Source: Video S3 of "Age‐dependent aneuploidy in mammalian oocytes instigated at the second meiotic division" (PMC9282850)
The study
The authors film live mouse oocytes going through the second meiotic division, from metaphase II into anaphase II. They compare aged females (47–50 weeks) with young adults (11–13 weeks) of the C57BL/6NCrl background, following individual chromosomes.

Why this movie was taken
It is one of five example movies (S1–S5) of oocytes from aged mice, each illustrating one chromosome segregation pattern; the pattern's name is printed in the frames. The metaphase II-arrested oocyte was activated with 10 mM SrCl2. Red is H2B-mCherry (chromosomes); green is CENP-C-EGFP (centromeres), from injected mRNA. By the legends of the sister movies, the added blue spheres mark the two sister centromeres of one followed chromosome. Single panel, confocal; 17–19 sections 1 µm apart, probably shown as a projection. Sections were taken every 1.5–3 min. The clock is min:sec relative to anaphase II onset, from -53:20 to 16:00. The bar is probably 10 µm, as in Video S5; this movie's own full legend was not available.

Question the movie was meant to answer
How do the marked chromosome's two sister centromeres move before and after anaphase II onset, compared with the other chromosomes, and where do they end up?

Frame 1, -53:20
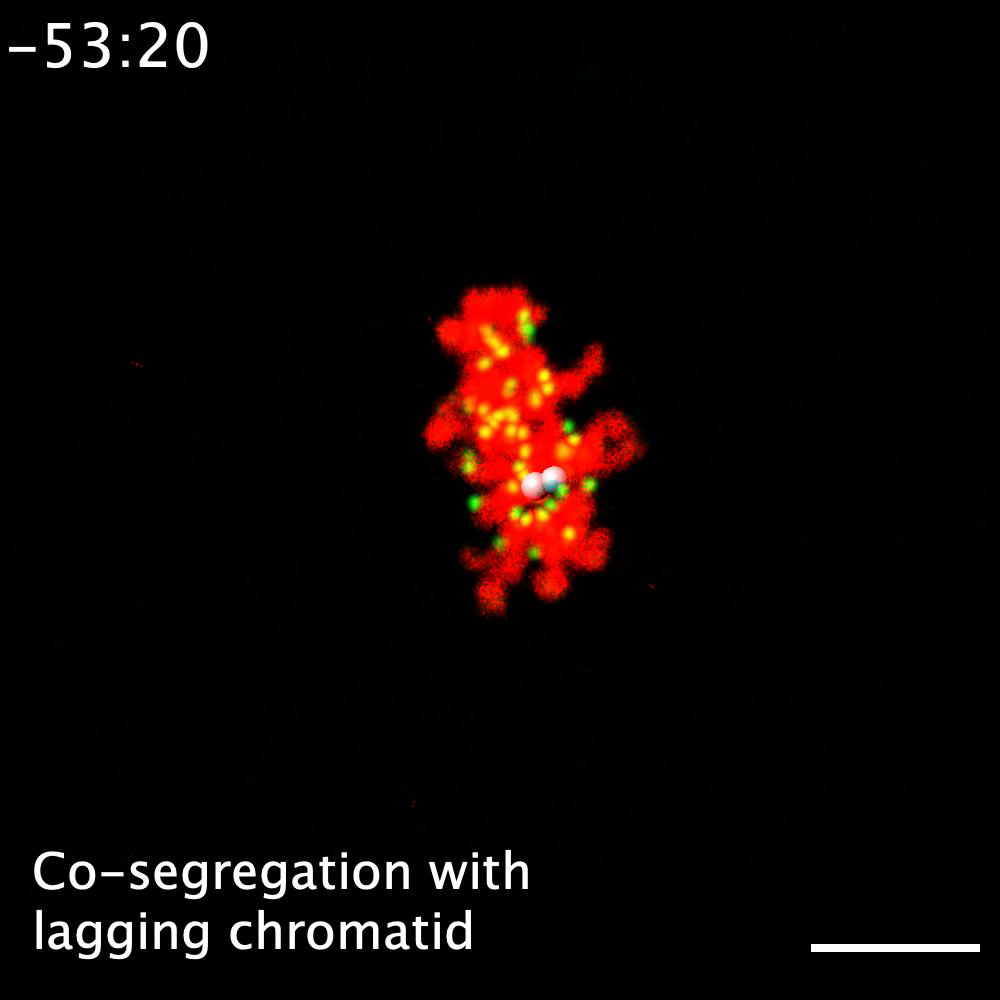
This mouse oocyte, from an aged female, is still in meiosis II before anaphase, with its chromosomes held together by the unlabelled spindle. H2B-mCherry shows the chromosomes as one elongated, ragged mass just under 20 µm long if the bar is 10 µm, with arms projecting from it. CENP-C, an inner kinetochore protein, marks the centromeres, most of which lie within the mass while a few sit at its edges, so alignment looks loose.

Normally each of the 20 chromosomes has two sister chromatids joined near the centromere by Rec8 cohesin, with sister kinetochores attached to opposite poles. Strontium drives calcium rises that activate APC/C; securin and cyclin B are destroyed, and separase cuts the remaining cohesin so that sisters part. Other work shows that cohesin declines with maternal age, which can loosen or separate sisters too early.

The followed sisters' centromeres lie side by side, about 1.2 µm apart in projection, on a line running across the plate. That orientation fits a bi-oriented pair. The gap is a little short, since normally segregating sisters in other metaphase II oocytes average about 1.6–1.7 µm in 3D (PMC6680117), but neither cohesion nor microtubule attachment is visible. The printed label says that they will co-segregate, with a chromatid lagging; the test is whether their behaviour before anaphase already differs from that of their neighbours.

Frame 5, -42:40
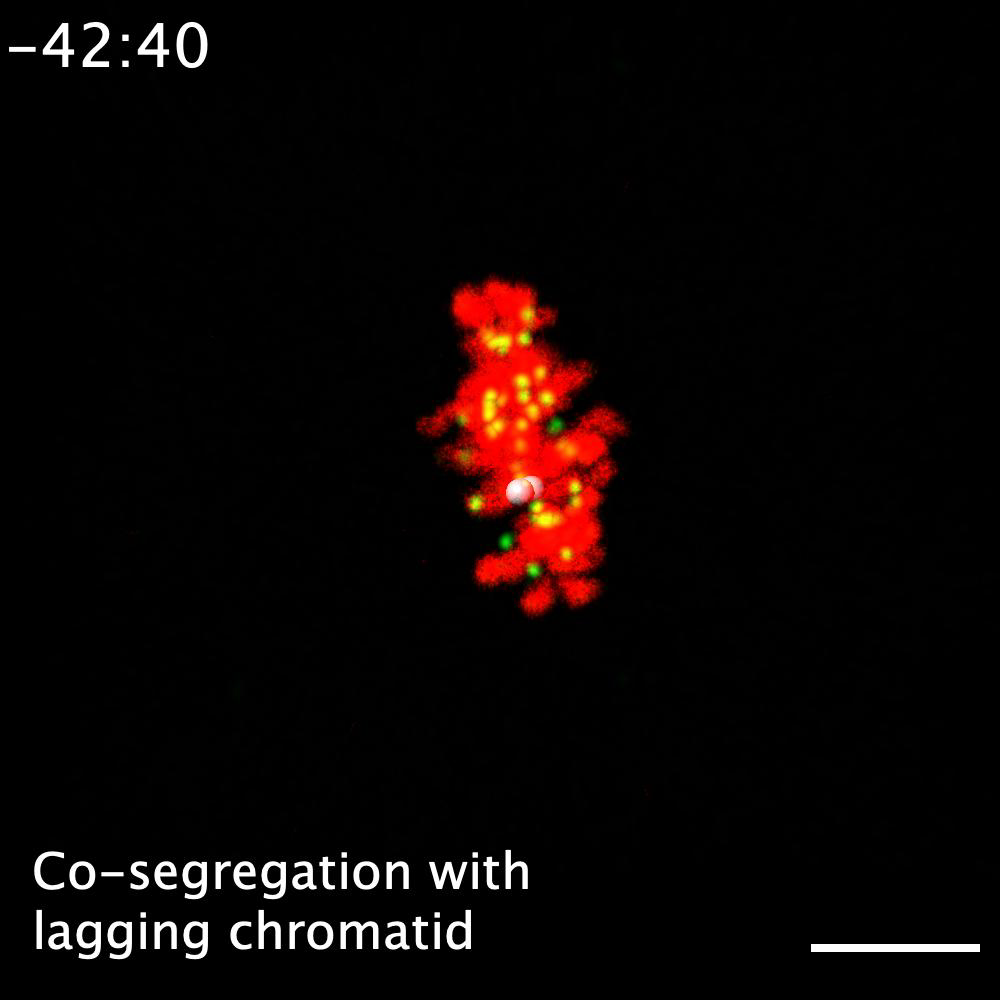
The oocyte is still in metaphase, with its 20-odd-µm chromosome mass undivided, but its chromosomes keep shifting. The followed centromere pair first drifts about 1 µm toward one side of the plate, then reverses and travels roughly 2 µm toward the other, while neighbouring arms and CENP-C spots rearrange. Such back-and-forth movement probably reflects changing pulling and pushing by kinetochore microtubules, which are unlabelled here.

Both sisters move together, as expected if cohesin still links them. Their projected spacing falls from about 1.1–1.2 µm early on to about 0.7 µm in the last two time points, so there is no sign of premature separation. The pair may be under less opposing tension, or may have turned partly into the depth of the section stack, which projection would also show as a shorter gap. The spacing therefore cannot tell us whether both kinetochores now face one pole, which could favour co-segregation. Other CENP-C spots also shift, so the pair's mobility is not yet distinctive.

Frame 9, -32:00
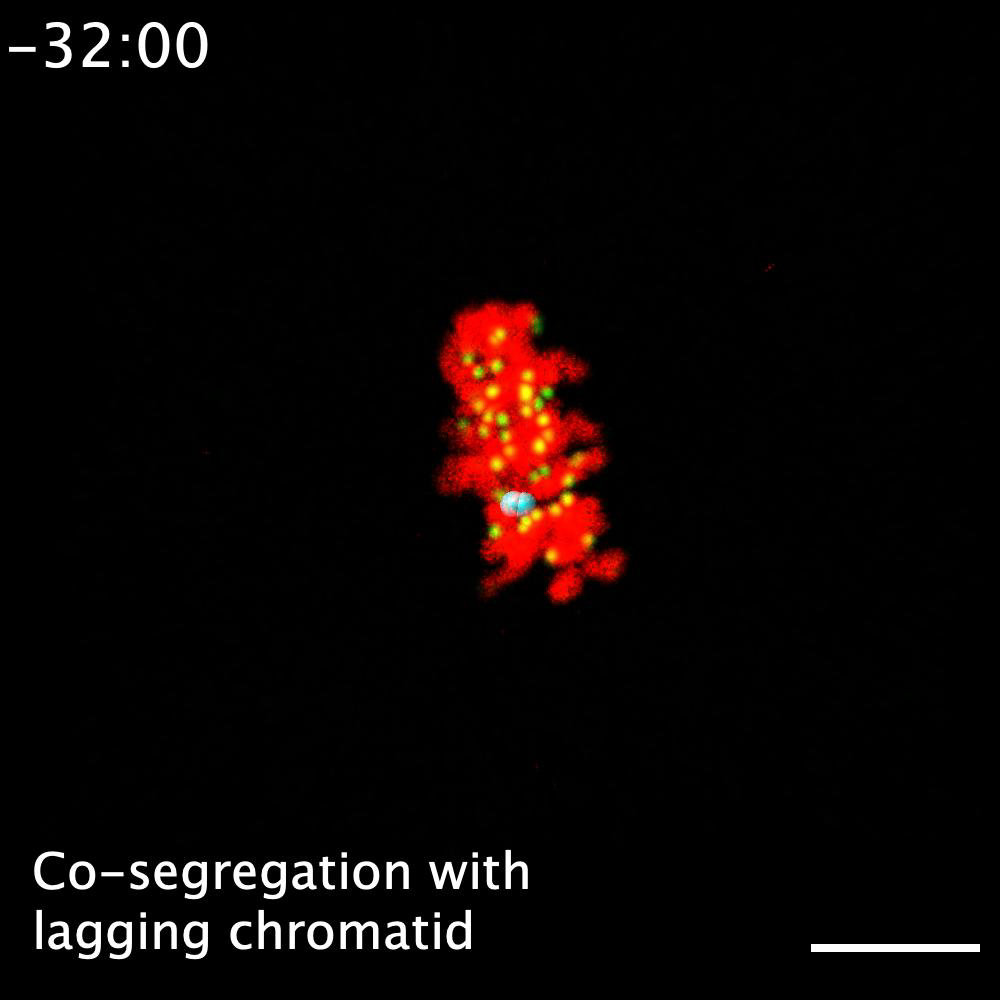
The oocyte is still in metaphase, and the followed sister centromeres stretch apart and come back together, as expected if they are still tethered and under changing tension. Their projected spacing rises from about 0.8 to 1.8 µm in one time step, then falls to about 1.1 and 0.7 µm. Early in this return the pair shifts about 1 µm toward one side of the plate, then moves partway back. Brief opposing pulls would fit, but so would the pair turning in depth, so the earlier shortening was not a lasting loss of tension. Nor does the transient gap indicate premature separation.

Many other CENP-C spots now form two loose rows facing each other across the plate, about 2–2.5 µm apart. If the rows are sister kinetochores pulled toward opposite poles, most chromosomes are bi-oriented and stretched, whereas the followed pair is now closer together. That is a first hint of weaker or faulty attachment, though individual sisters cannot be matched here and projection could shorten the gap.

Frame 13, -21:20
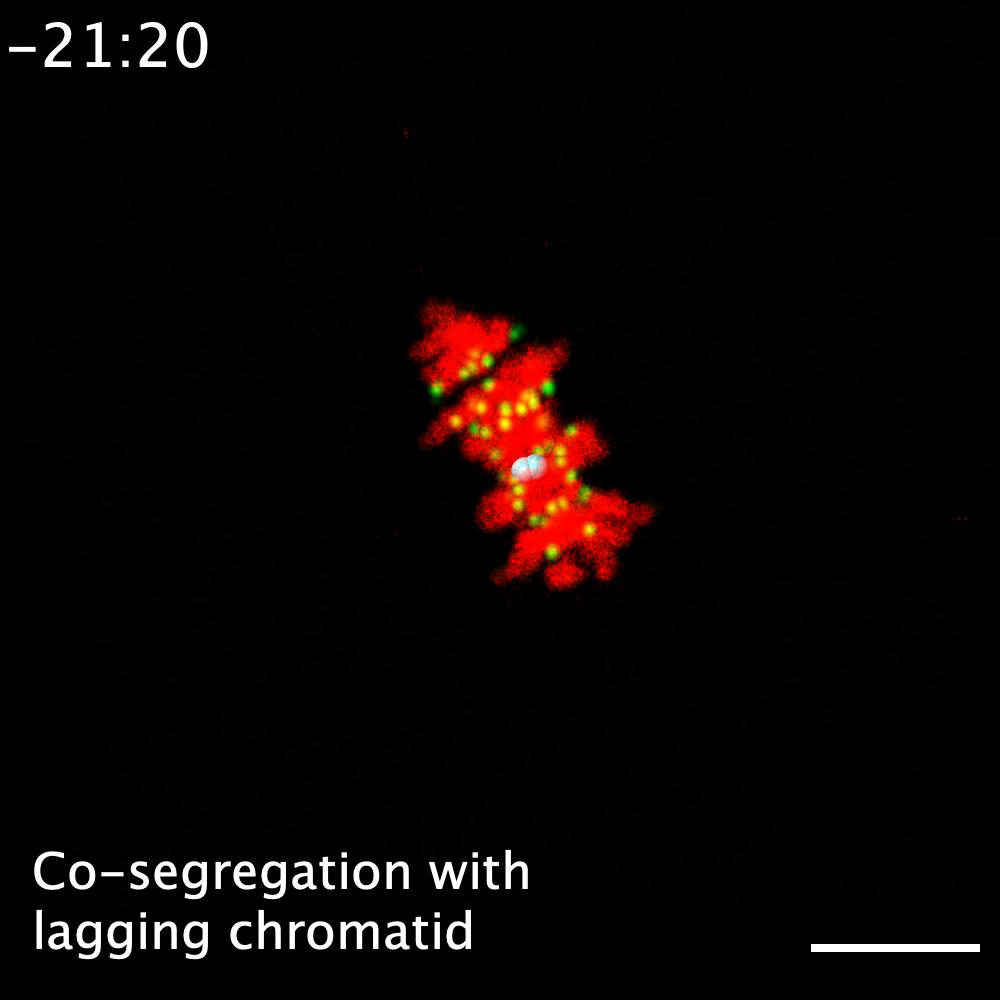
The followed sisters remain paired in metaphase, but their centromere axis swivels before turning back across the plate, and the pair returns to the equator. At first one sister almost hides the other, so the pair then lies partly along the depth of the stack. At -26:40 its axis is about 40° off the presumed spindle axis, and by -24:00 the sisters sit side by side again, roughly along it. Changing kinetochore-microtubule attachments could turn a chromosome this way, although the whole plate also tilts by about 15°.

The pair had been about 1.2 µm to one side of the plate's midline. By -26:40 it has crossed back to the midline and stays within about 0.4 µm of it, while also moving 1–2 µm along the plate toward its middle. It is therefore still being shifted in both directions, as in an oscillating chromosome.

The depth turn weakens the previous hint of low tension. Still, once back across the plate, the sisters are only about 0.7–0.9 µm apart in projection, while other CENP-C spots face each other across 2–3 µm. Weak opposing tension therefore remains possible, with no sign of early separation.

Toward one end of the plate, a cleft opens between neighbouring chromosomes. It runs across the plate, so it is loosened packing rather than sisters parting at anaphase.

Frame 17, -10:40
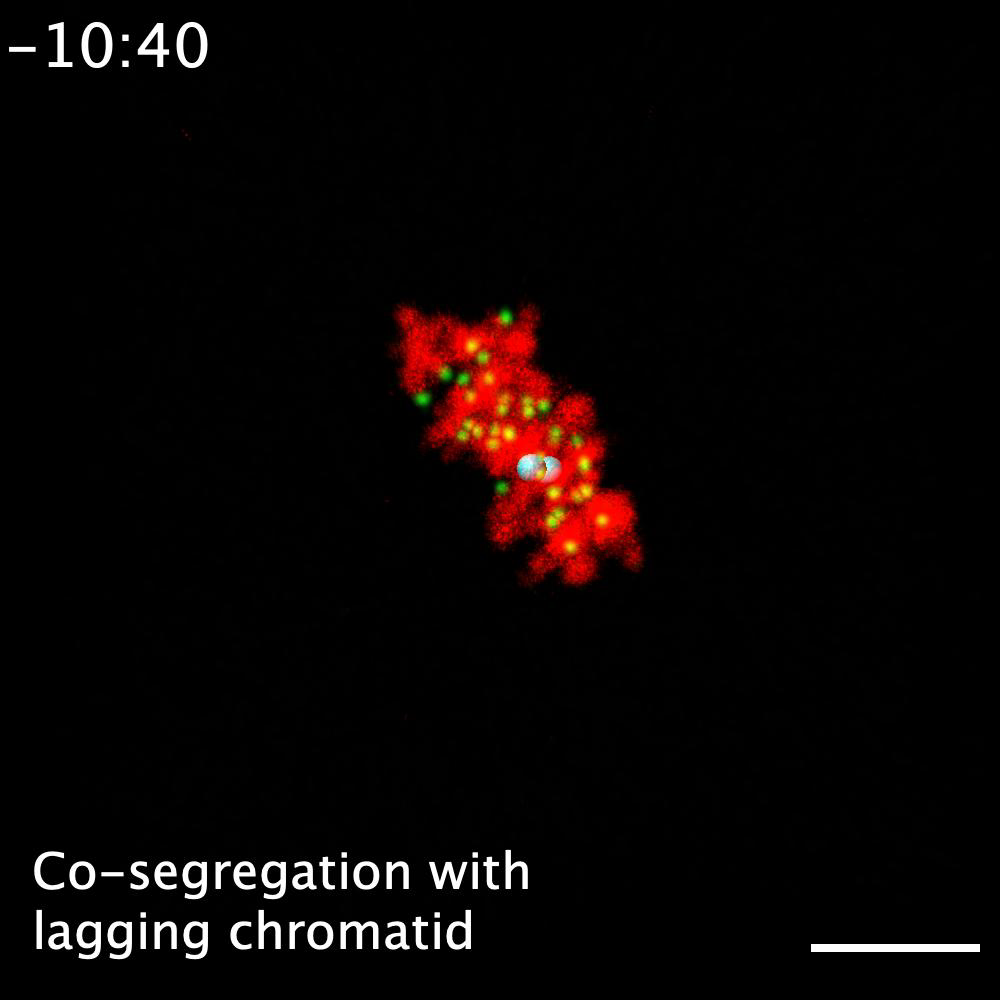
The oocyte is still holding its sister chromatids together about ten minutes before anaphase, with one undivided chromosome mass. The followed sisters stay paired near the middle of the plate and drift by less than 1 µm. Their projected spacing wavers between about 0.6 and 1.1 µm with no steady stretch, still short of the 2–3 µm between many opposing CENP-C spots.

What changes is their orientation: the pair turns by roughly 25° early on and then holds, ending about 40° away from the presumed spindle axis. That is what weak or misdirected pulling on one kinetochore might produce, for example by merotelic attachment to both poles. This guess would fit a later lagging chromatid, but hidden depth and unlabelled microtubules leave it open.

Around the pair, the cleft largely closes and a long arm at the opposite end of the plate draws in, so neighbours repack. CENP-C spots persist at the loose end's margins; whether any are separated sisters cannot be told.

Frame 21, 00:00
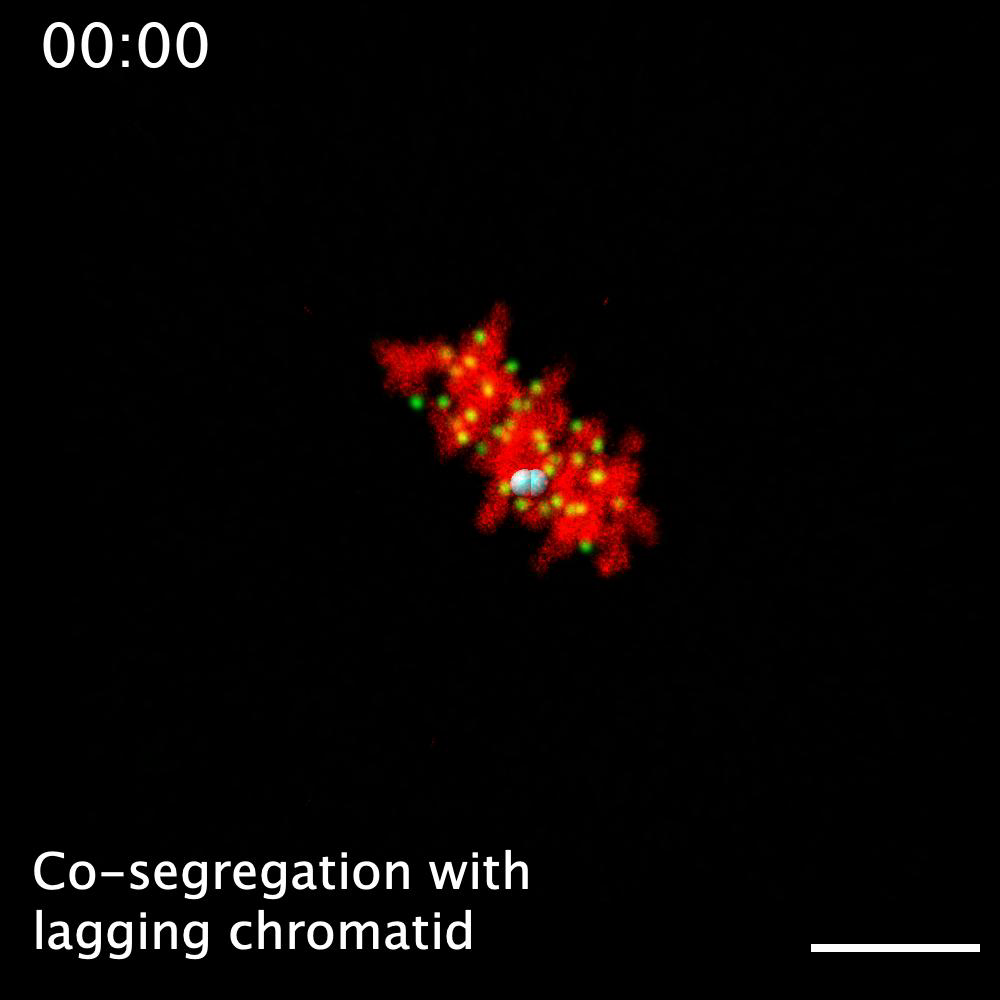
The oocyte reaches its annotated anaphase onset with the chromosomes still in one undivided mass about 20 µm long. CENP-C spots are spread across it, with no clear gap between two departing sets. Separase may already be cutting the remaining cohesin, but cohesin is unlabelled, and any sister separation is still too small to divide the mass.

The followed sisters move together and reverse direction. They first drift about 0.8 µm toward one face of the plate, until -05:20, then travel roughly 2 µm toward the other by time zero, in two steps. Their axis swings back to about 20° from the presumed spindle axis at -08:00, then out again to about 45°. Their projected spacing fluctuates between about 0.6 and 1.2 µm. At time zero the added spheres meet in a straight seam, so both centromeres lie at nearly the same depth and the gap of about 0.7 µm is not just foreshortened. That strengthens the case for weak opposing tension.

Stronger net pull toward one pole, perhaps through syntelic or merotelic attachment, would fit the joint shift and the labelled outcome. However, the shift follows a reversal, and the pair made a similar excursion earlier in metaphase, so it could be another oscillation.

The plate also tilts by roughly 10–15°, but that alone does not account for the pair leaving its midline.

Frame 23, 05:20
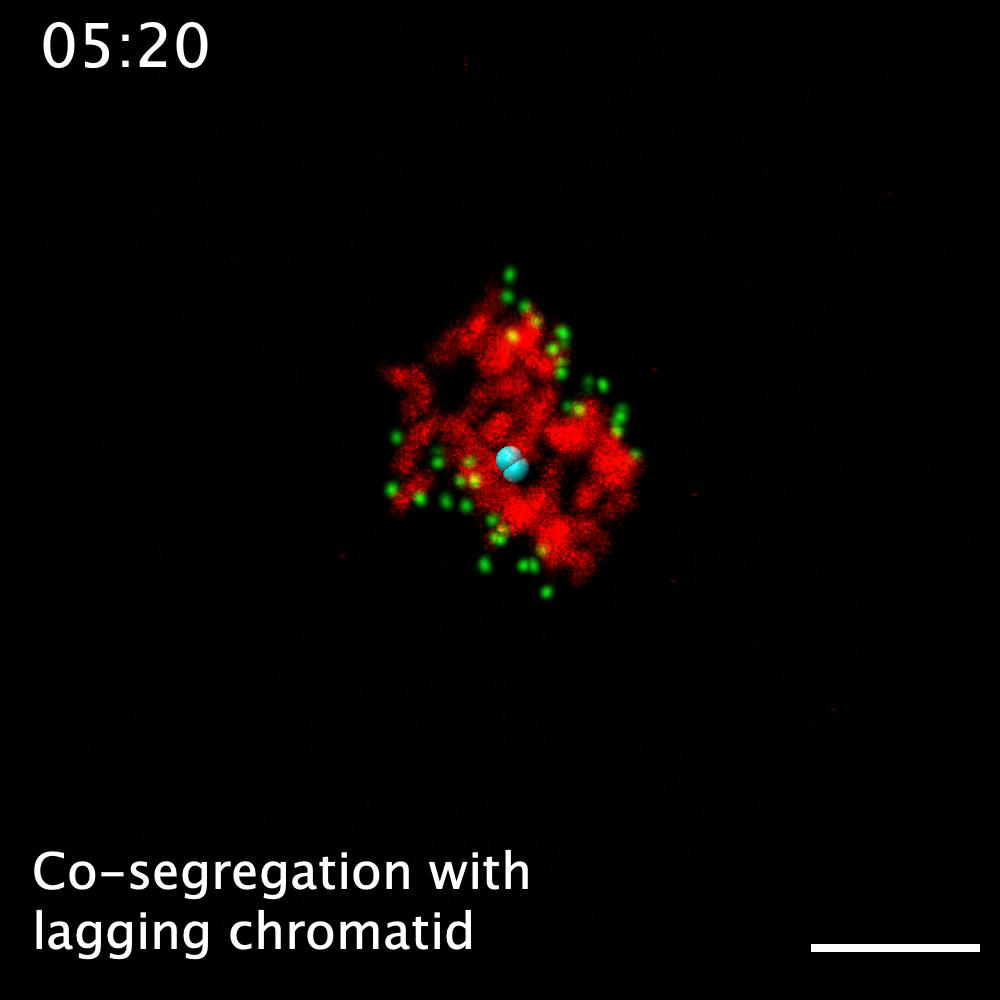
The oocyte is now in full anaphase II: most sister chromatids have been released and are pulled apart, which implies that separase has cut the cohesin holding them. CENP-C spots form two loose opposing rows about 5 µm apart at 02:40 and roughly 10 µm apart by 05:20, so most of the separation comes late. The centromeres lead at the outer edges, while the H2B-labelled arms trail inward and still fill the middle, as expected for mouse telocentric chromosomes.

The followed sisters do neither: they stay only about 0.6–0.9 µm apart and make almost no net movement toward either pole. They are left behind between the rows, about 1.5 µm off the midpoint, so one row is some 3.7 µm away and the other about 6.6 µm. Their axis turns steeply across the spindle axis. This weakens the earlier idea of a strong joint pull to one pole. Merotelic attachment, with opposing pulls nearly balanced, fits better, although weak attachment or locally uncut cohesin remains possible. Lagging is now visible; co-segregation is not yet.

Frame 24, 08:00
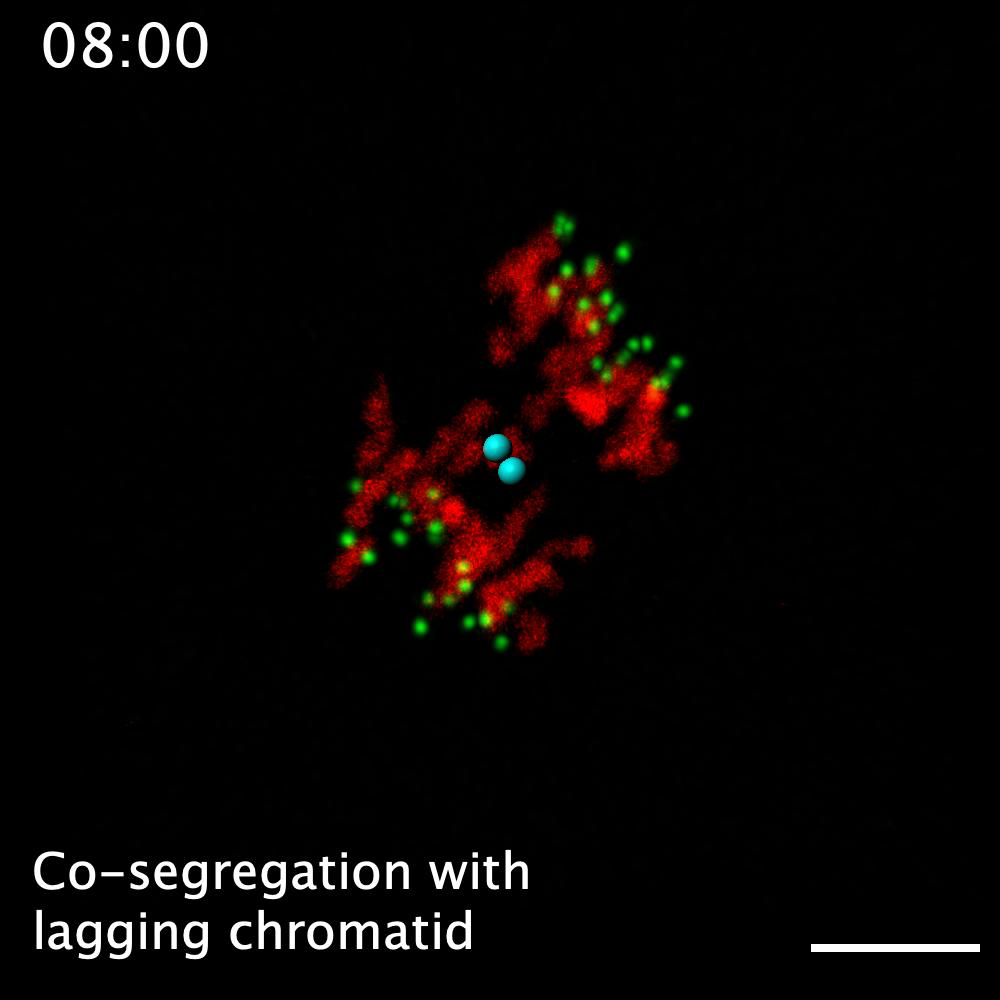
The oocyte now splits its chromosomes into two distinct sets. The two CENP-C groups move from about 10 to roughly 18 µm apart in 2:40, so each moves poleward at about 1.5 µm/min. Chromatid arms still trail inward, but the midzone has largely cleared, so arm cohesion has evidently been lost across most chromosomes.

The followed sisters stay behind with some H2B-labelled chromatin, moving only about 0.6 µm and remaining a little nearer the set they were already closer to. Their spacing widens from about 0.7 to 1.6 µm, mostly across the spindle axis. Cohesin may now be cut without the sisters being pulled to opposite poles, but an equally wide gap came and went in metaphase, so this is not proof of release.

Near-balanced merotelic pulling still fits best; weak attachment is also possible. An arm from the nearer set reaches the pair, but whether it is connected cannot be told. Co-segregation is still not visible.

